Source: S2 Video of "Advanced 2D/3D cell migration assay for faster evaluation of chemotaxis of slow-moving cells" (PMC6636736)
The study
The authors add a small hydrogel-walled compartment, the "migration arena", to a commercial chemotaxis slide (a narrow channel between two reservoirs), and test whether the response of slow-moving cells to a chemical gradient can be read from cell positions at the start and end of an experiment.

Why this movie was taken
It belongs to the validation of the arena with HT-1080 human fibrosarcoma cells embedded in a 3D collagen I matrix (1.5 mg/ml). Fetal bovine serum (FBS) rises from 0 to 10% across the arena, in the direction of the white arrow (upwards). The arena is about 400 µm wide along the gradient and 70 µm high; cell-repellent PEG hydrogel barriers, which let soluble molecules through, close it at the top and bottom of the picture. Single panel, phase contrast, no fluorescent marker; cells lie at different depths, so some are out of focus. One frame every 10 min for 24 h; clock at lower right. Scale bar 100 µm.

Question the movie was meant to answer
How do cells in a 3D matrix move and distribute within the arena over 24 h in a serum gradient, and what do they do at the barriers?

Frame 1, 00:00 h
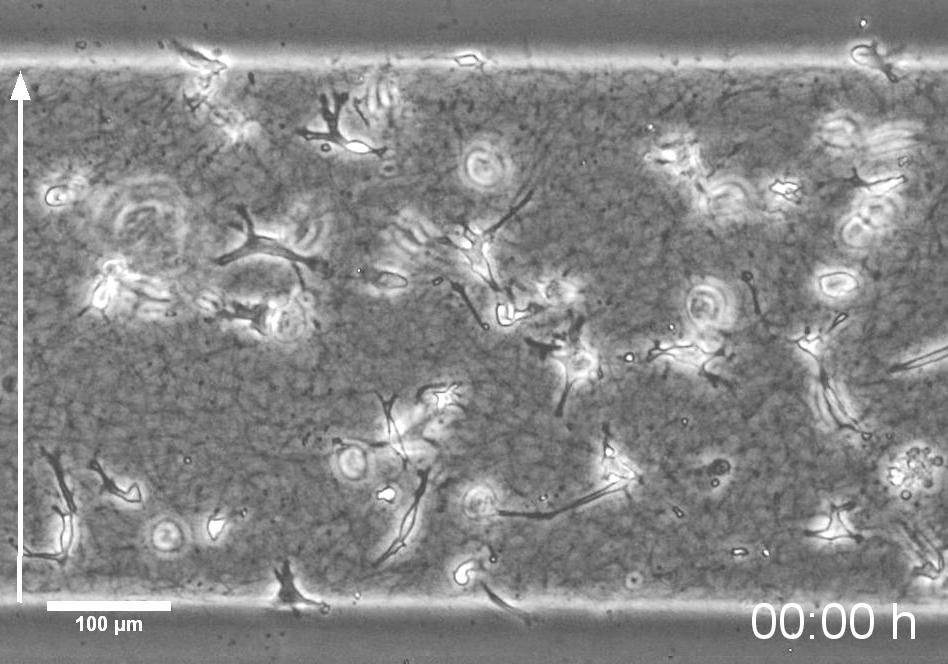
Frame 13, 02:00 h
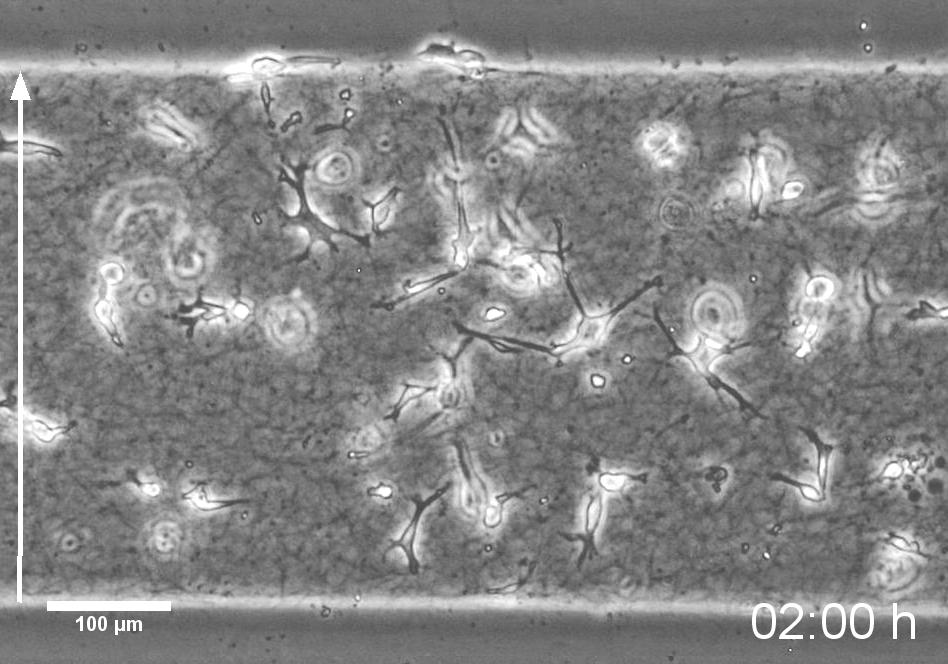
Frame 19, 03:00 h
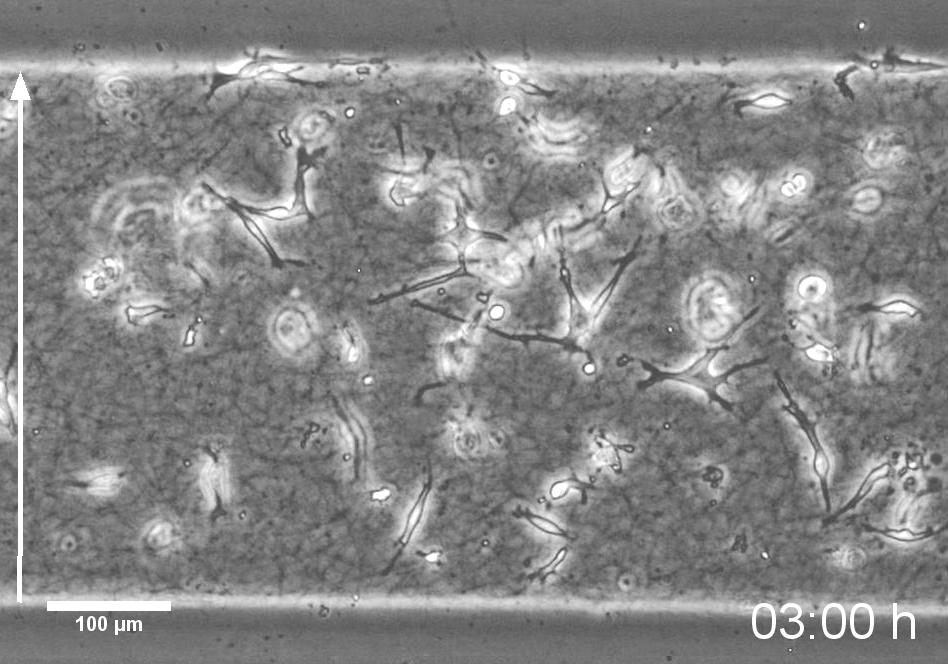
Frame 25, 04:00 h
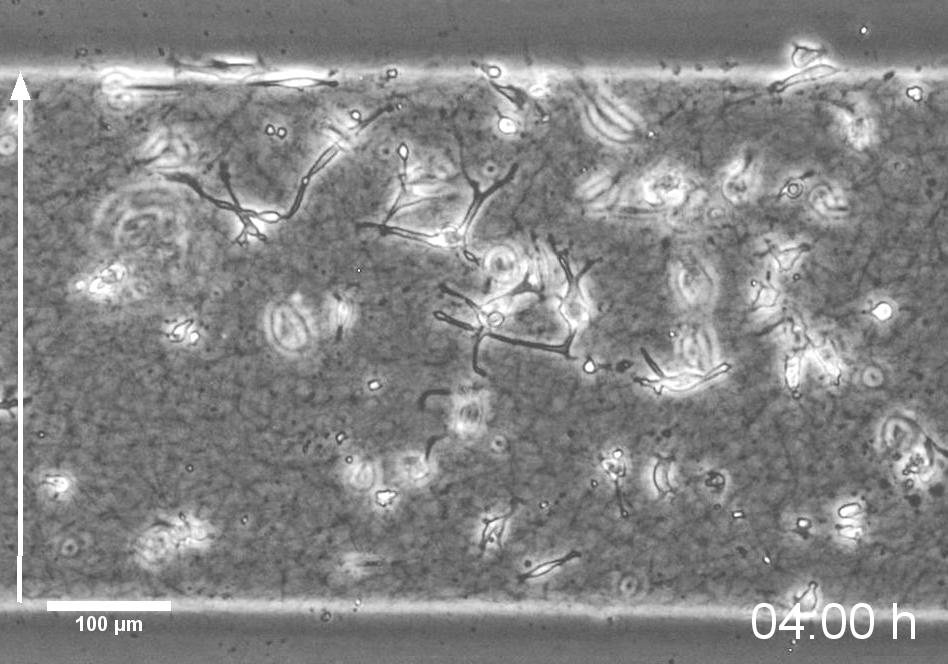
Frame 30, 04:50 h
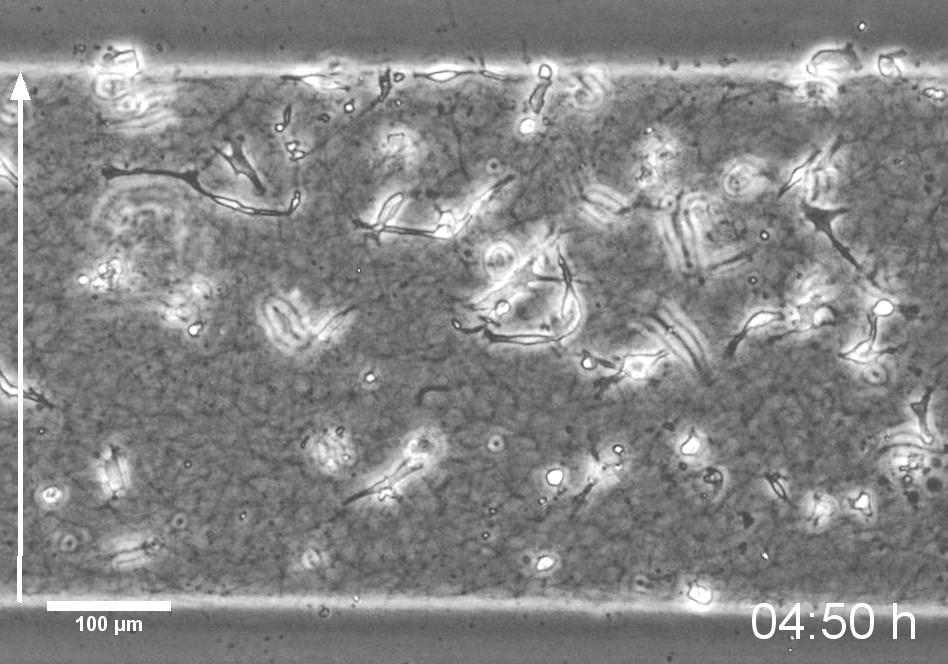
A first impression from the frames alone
The high-serum edge seems to move about 10 µm into the arena, mostly in the first hours, while the low-serum edge stays put. Seen: at 00:00 the bright edge lies slightly beyond the tip of the arrow overlay. By about 04:00-05:20 it lies level with the tip, and it stays there or slightly further in. The low-serum edge and a speck in the hydrogel keep their positions, which argues against stage drift. Inference: the hydrogel may swell, the collagen may detach or be pulled from the wall by cells, or the crowded row may only change the phase halo. A moving interface or gap would offer a simple route for cells later seen past the margin. It would also bias end-point positions measured from the edge. The notes treat the wall as fixed.

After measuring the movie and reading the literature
Both arena walls appear to creep slightly inward
In this one movie, once stage jitter is removed, the edges of both walls of the small cell chamber shift inward by about 2 to 5 micrometres, so the apparent one-sided 10-micrometre shift is only about half real, is not one-sided, and has no proven cause.

What cannot be settled comes first: there is no movie without cells or without serum, and the one other movie does not show the effect, so the cause is untested.

The first reader saw the high-serum wall move about 10 µm into the arena while the low-serum wall and a speck stayed put. Half of this holds. The speck does not stay put: at 04:00, when the edge looks 12 px lower, the speck is already 7.2 px lower. Stage jitter is therefore more than half of the raw shift.

After registration I ran the test that the first reader said would refute the finding: edge profiles in cell-free columns. The shift survived. The upper edge moves inward in 24 of 24 blocks at 2.3-3.3 h and 18 of 18 at 8-10 h, reaching about 3 µm then and 5 µm at the end. The lower edge also moves inward, in 16 of 16 and 15 of 15 blocks, by about 2 µm. The arena narrows by just under 2%. Specks near the bottom of the picture hold their distance from the reference bead within 0.3 px, so this is not magnification.

Whether the wall itself moves is less sure. Four of five dark specks on the upper face travel with the edge, but they lie close together; the fifth hardly moves, and none of three specks at the lower edge does. Collagen texture near both walls shifts inward by 1-1.5 px, against errors of up to 0.9 px in the middle of the arena.

S1 Video, without collagen, warns against trusting a bright edge. There both edges slide the same way by 6-10 µm while arena specks move far less, sharpness rises, and the arena does not narrow.

Three causes remain. Passive settling of the barriers after filling is slightly favoured (40%): two-sided, early, decelerating; but the gels were equilibrated overnight. Collagen shrinkage pulled by cells (30%) fits the lack of narrowing in S1, and the authors name shrinkage as a problem they prevented. An optical shift of the band (30%) fits S1 and the still specks, but not the moving ones, nor the flat focus of the first 3 h.

The paper reports no wall movement in the passages read, and measures positions from the arena edge. At 2-5 µm against a reported 51 µm shift of the cell population, any bias is small. Swelling of such gels, and the case for non-swelling gels in gradient devices, is in print (also 26, 37, 38). What remains is a technical caution from one movie.

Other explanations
1. Collagen shrinkage by cell traction pulls the walls inward (about 30%). For: the paper names shrinkage as a problem that collagen pre-coating prevented; inward field on both sides; the upper wall moves about twice as far and cells gather there; collagen-free S1 does not narrow. Against: movement is under way in cell-free columns before the crowd, and the lower edge moves with few cells near; the barrier is described as non-adhesive.

2. Optical: focus or refractive-index change displaces the bright band (about 30%). For: S1 edges move 6-10 µm while arena specks move under 2 px and sharpness rises 1.06 to 1.14; upper-edge specks in S2 sharpen over frames 1-7; 0 of 3 lower-edge specks and 1 of 5 upper specks stay still while the band moves; S2 sharpness falls slowly, 2.71 to 2.48. Against: four upper specks and near-wall texture move too; focus is flat (2.71 to 2.72) over the first 3 h while the edges already move; frame-to-frame edge position does not follow focus (r 0.14 and -0.23).

3. Stage drift or magnification: rejected as the whole cause. Two barrier specks about 610 px below the reference bead, near the bottom of the picture, change by 0.3 px or less, and the two edges move in opposite directions.

4. Crowded-row halo: rejected for the early shift (cell-free blocks); explains part of the late widening.

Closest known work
All opened in passages only.
PMC5575316, the nearest: states that equilibrium swelling alters the geometry of most synthetic hydrogels, and makes a non-swelling gel for chemokine-gradient devices. Same practical problem; differs in gel and in having no thin barrier beside collagen.
PMC9364318: swelling of PEG-norbornene gels strains and aligns cells at dentin. Same chemistry family; cells are inside the gel.
PMC10970633: PEG-norbornene gels swell after formation, treated as steady after one day.
PMC13273626: swelling ratios and stiffness of PEG-norbornene gels.
PMC6702460: cell-driven collagen gel contraction at microscale (rival 1).
What is left as new: only a 2-5 µm edge shift in this particular arena, in one movie, cause unknown.

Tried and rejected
- Raw edge positions: contaminated by jitter.
- First cell-free selection too strict, almost no blocks passed; repeated with a relative texture threshold on registered window medians.
- Wall-speck tracking hit an 8 px limit; repeated with 14 px.
- S1 specks: overlay text and jumping templates in the first lists; six good specks kept. S1 hydrogel specks were unusable, being on the band or at search limits.
- A gap between collagen and wall as an escape route: none seen by eye in the cell-free crops up to 05:30; not measured.

